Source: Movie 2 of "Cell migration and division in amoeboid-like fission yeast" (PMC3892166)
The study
The authors weaken the cell wall of Schizosaccharomyces pombe and test what this does to cell shape and behaviour. They use cells lacking pck2, a protein kinase C homologue needed for making wall glucans. The wall is removed with enzymes and the cells are then left to recover in osmotically stabilised medium; these cells rebuild only a weak or partial wall (called RP-pck2Δ).

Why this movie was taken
It is part of the basic description of the shape of RP-pck2Δ cells. It is transmitted light (DIC) with no fluorescent marker; a single small field, greyscale. The caption gives one image every 15 min for 150 min, but the file has 17 frames, more than that would need, so the exact timing of each frame is uncertain. No clock or scale bar is visible in the first and last frames.

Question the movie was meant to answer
How do the shape, size and position of a weak-walled cell change over time, and how does the cell body relate to its wall?

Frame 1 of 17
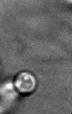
A fission yeast cell normally owes its rod shape to its wall, a shell of β- and α-glucans with an outer galactomannan layer, laid down mainly at the growing tips and the septum. The wall holds the plasma membrane against a turgor of around a megapascal [PMC10274794], and actin and microtubules steer where new wall goes. Pck2, acting downstream of Rho GTPases, promotes glucan synthesis, so a pck2Δ cell stripped by enzymes should rebuild only a thin or incomplete wall. Osmotic support in the medium lowers the pressure difference that would otherwise burst it. The experiment asks what the cell body does when its casing no longer fully confines it: whether it stays put, swells, regains a rod or moves relative to its wall.

Here the cell is compact and nearly spherical, the shape expected when membrane and cortical tension act without a stiff, cylindrical wall. Its smooth, unbroken edge suggests that it is intact. It lies out of sharp focus, so little of its interior is resolved; the one or two bright spots near the periphery may be vacuoles or lipid droplets. It abuts a blurred elongated structure, which could be a neighbouring cell, a mother cell from which the sphere emerged, a wall remnant or an out-of-focus part of the same cell. DIC alone cannot show whether wall surrounds the sphere, and one frame cannot show growth or movement.

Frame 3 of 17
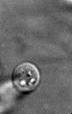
The cell body is expanding while staying almost round. Its diameter increases by roughly a third, more in the first step than in the second, and its margin stays smooth and continuous. The estimate ranges from a fifth to two fifths depending on which edge of the blurred starting sphere is taken. The expansion is lopsided: the base beside the blurred elongated structure barely moves while the opposite side advances, as if the cell were anchored there. Whatever wall it has rebuilt is evidently too compliant to hold its size or channel growth into a narrow tip. Probably turgor stretches the surface as water enters and exocytosis adds membrane, since a lipid bilayer itself stretches only a few per cent.

Another possibility is that cytoplasm is flowing into the sphere from the elongated structure, if that is the same cell's casing; no passage between them is visible. Refractile bodies, probably vacuoles or lipid droplets, now lie scattered through the interior, but the cell also comes into sharper focus, so they need not have moved. The focus change exaggerates some of the size gain too, but hardly explains the one-sided advance.

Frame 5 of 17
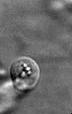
The weak-walled cell keeps enlarging away from its anchored base and is becoming slightly oval. It lengthens by roughly a sixth and widens by less than a tenth, while its margin stays continuous. Such broad expansion suggests a yielding surface without a sharply focused growth zone, unlike the narrow tip growth of a normal fission yeast cell. Water uptake, with membrane added by exocytosis, still explains this best.

The contents are now becoming polarised. The refractile bodies move away from the base and gather, first loosely and then as one tight cluster, in the middle and far half of the cell. A smoother region is left near the base. Cytoplasmic flow or cytoskeletal transport could carry them, or an enlarging vacuole could push them. Alternatively, the smooth region may be an early sign of the cell body pulling back from its casing, but no membrane clearly separates the two regions. Refocusing could alter which bodies are sharp, though the shift progresses consistently.

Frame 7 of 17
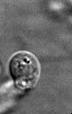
The weak-walled cell keeps growing away from its base and is changing from an oval to a bulb: a broad, round far part on a narrower basal part. It lengthens by about a sixth, at a fairly steady pace, and widens by clearly less, while the base stays nearly fixed. A shallow notch now marks one flank where the two parts meet. Probably the base is held by a stiffer collar of wall, new or left over, while the more compliant surface beyond it yields to turgor. Because the notch lies where the elongated neighbour touches the cell, contact with it could also restrain this flank. The cell body may instead be easing out of a partial casing, but the base has not emptied and no membrane is seen pulling away from it.

The refractile cluster first shifts farther outward, then breaks up, leaving a compact group near the far end while granular material reappears in the base. The clearing at the base noted earlier was therefore temporary, which argues against early retraction there; cytoplasmic mixing fits better, though a focus change could contribute.

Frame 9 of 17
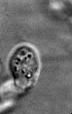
The cell is now extending mainly along one axis, and its larger organelles are clearing from the base. The far end advances by about a fifth of the cell's length at a steady pace, while the width hardly changes and the bulb becomes a longer oval. In the first step granular material still fills the base. By the second, the lowest refractile bodies have moved outward, leaving a pale pocket outlined by a thin, stationary line. The pocket could be a basal vacuole or organelle-poor cytoplasm. It could also be a wall remnant from which the cell body is beginning to withdraw, pushed by turgor toward its more compliant end, but no membrane clearly closes off the body, and an earlier clearing refilled.

The tight far cluster has broken into many separate round bodies, perhaps vacuoles dispersing. The broader halo suggests some refocusing, which could change which bodies appear, but the stepwise advance looks real.

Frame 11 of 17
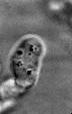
The cell keeps elongating from its fixed base, but its growth has turned to one side. It lengthens by nearly a fifth over the two steps while its width changes little. The far end first broadens asymmetrically, then becomes a rounded lobe leaning over a shallow concavity on one flank. Probably the surface yields, or receives new membrane and wall, more on that side; a stiffer patch of wall on the concave flank could also bend it. The front remains much blunter than a normal growing tip.

The pale basal pocket stays in place and, if anything, becomes slightly shallower while the far end advances, although its border is now sharper. A body steadily withdrawing from its casing should have deepened it, so expansion explains the advance better than emptying of the base. The sharper border could still be the body's membrane inside a wall remnant.

The many refractile bodies give way to fewer, more separated ones, including a large round one. Vacuole fusion is possible, but bodies may simply have clustered or left focus.

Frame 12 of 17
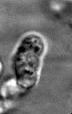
The cell continues to extend at its far lobe, and it is lengthening without getting fatter. The far end advances by roughly a twentieth of the cell's length, a pace similar to before, while the middle becomes slightly slimmer and the flank opposite the concavity straightens. Turgor is therefore probably still deforming the surface mostly at the far end, while the older flanks yield less, perhaps because more wall has built up there. The small sideways shift of the whole cell is shared by a neighbouring object, so it is drift rather than movement.

Refractile bodies now crowd the far lobe, and the middle holds a rounded, finer-textured area that could be the nucleus, though nothing here identifies it. Transport or flow toward the growing end would fit, but a focus change could also bring different bodies into view. The pale basal pocket deepens slightly again and looks mottled rather than empty, so this interval does not show the body leaving a casing.

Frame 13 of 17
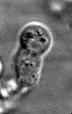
The far lobe is ballooning, and the cell has changed from a leaning oval into a round head on a narrower basal trunk. Its far end jumps forward about three times as far as in the previous step, lengthening the cell by roughly a sixth, and the head widens noticeably while the trunk keeps nearly the same width. A waist now indents both flanks, most deeply on the formerly concave side. Probably the head's surface has suddenly yielded under turgor and rounds up like an unwalled body, while stiffer wall holds the trunk like a collar. So abrupt a change after a long steady advance fits a local weakening or tear of the wall better than faster wall synthesis, though no tear is visible. Because the trunk neither empties nor shrinks, added volume and surface explain this better than simple transfer of cytoplasm outward.

The large refractile bodies have advanced with the head, which now also contains a smooth central area. This could be the possible nucleus seen lower down before, carried outward, or just organelle-poor cytoplasm. The pale basal pocket is largely replaced by granular material, again weakening the idea of steady withdrawal, although the base is less sharply focused. The waist is not evidence of a septum: no dividing wall is visible.

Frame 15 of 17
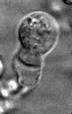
The cell body is now withdrawing from its own wall and passing through the waist into the swelling head. Its rear margin, a smooth curve bulging toward the base, first pulls away from about a quarter of the trunk, then from more than half, moving faster in the second step. By then it lies obliquely, having also peeled away from one side wall while staying against the flank with the deeper waist. The vacated trunk keeps its outline as a pale, nearly empty casing, so this is a stiff wall remnant that holds its shape without the cell body inside. The moving boundary cannot be a septum, which would be fixed to the side walls.

Probably the weak head wall yields to turgor, cytoplasm flows into it, and the rear membrane detaches from the wall; membrane tension or actomyosin contraction could help. The head widens by about a fifth and, by rough geometry, gains more volume than the trunk loses, so growth probably continues too. The body's total surface grows by less than a tenth, so membrane drawn from the trunk could supply most of the head's new surface. Whether the earlier basal pockets were first signs of this withdrawal stays open. The cell's continuous margin suggests it remains intact.

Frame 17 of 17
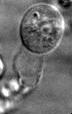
The cell body has now left the trunk altogether and rounded up beyond the waist, so cell and old wall are almost two separate objects. The rear tongue clears the trunk in the first step and becomes a smooth convex margin; in the second this margin barely moves while the far side keeps advancing. Withdrawal is thus finished, but by rough geometry the body still gains perhaps a quarter in volume overall, so expansion continues, probably by water uptake plus added membrane.

The empty trunk keeps its width and still meets the body's flanks. A wall that stands unsupported by turgor is stiff, which strengthens the collar idea: the cell escaped through its weakest region. A lysed daughter compartment is unlikely, since the body's boundary moved through the trunk.

A ring with a darker centre appears mid-cell, possibly the nucleus with its nucleolus, or a vacuole coming into focus. The intact oval has no growth tip; whether thin wall covers it cannot be told.

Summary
Turgor pushes a fission yeast cell's membrane outward, and wall strength decides where the surface yields. The timing is approximate: 17 frames would span 240 min at 15 min per frame, or 150 min at about 9 min. The weak-walled cell begins as a small sphere and expands broadly from a fixed base (frames 1–5, up to about 40–60 min). It becomes a bulb, then a blunt, leaning oval (frames 7–12, about 55–165 min), its far end advancing at a nearly steady pace. In frame 13 (about 110–180 min) that advance jumps about threefold and the far end balloons into a round head above a waist. The rear of the cell body pulls away from the basal wall only afterwards (frames 14–15), and by frame 17 the body is an intact oval outside an empty casing. Probably the head wall yields while a stiffer trunk wall does not, so cytoplasm flows outward and the rear membrane detaches. Water uptake and added membrane presumably supply the growth. I see no septum or lysis.

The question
The movie answers the question clearly for this one cell. Its shape goes from sphere to oval, to head-and-trunk, and back to a rounded oval (frames 1, 5, 11, 13, 17). It does not regain a rod, whereas wild-type spheroplasts in other work form a growth zone of normal width [PMC3240611]. Its projected diameter about doubles or slightly more, although focus affects the early measurement. Its position first shifts through one-sided expansion from an anchored base, then through true displacement of the cell body (frames 14–17). The body and wall can therefore separate: the body leaves and the casing keeps its form. The basal pockets in frames 9–12 are ambiguous. In another movie of the study, apparently wild-type cells under wall-digesting enzyme, a body also squeezes out of a standing casing, within about 11 min, so escape as such need not depend on losing pck2. In two others, apparently of recovered mutant cells, a new sphere grows beside a mother that keeps most of its contents, so full escape is not the only outcome. The mechanism, the dependence on pck2 and the frequency of escape are not shown here.

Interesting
1. The empty casing reaches well beyond the original sphere, so much of it was probably built or stretched during the movie; "old wall" would be misleading. It also has two parts, a narrow, heavily outlined basal cup about as wide as the first sphere and a wider, fainter upper part, perhaps older and newer wall. I am fairly confident of the first point, given little drift, and less of the second. Pulse-labelling wall with fluorescent lectin, then staining glucans with calcofluor or aniline blue, would separate old from new wall and show whether the escaped body carries any.

2. By rough geometry, volume rises at least sixfold and surface more than threefold from frame 2, beyond what lipid stretching allows. During ballooning and escape (frames 13–17), however, volume rises by about half while surface gains only about a seventh: rounding up lets the cell swell with little new membrane. I am moderately sure, because focus and an assumed round cross-section matter. Three-dimensional imaging of a membrane marker, with exocyst mutants and osmotic shifts, would separate membrane addition from swelling.

3. The cell enlarges greatly without a visible septum, and a ring with a darker centre, possibly a nucleus, appears in the escaped body. Growth may be uncoupled from division, but confidence is low: the cycle stage is unknown and the ring could be a vacuole. Nuclear, spindle-pole and contractile-ring markers would test this.

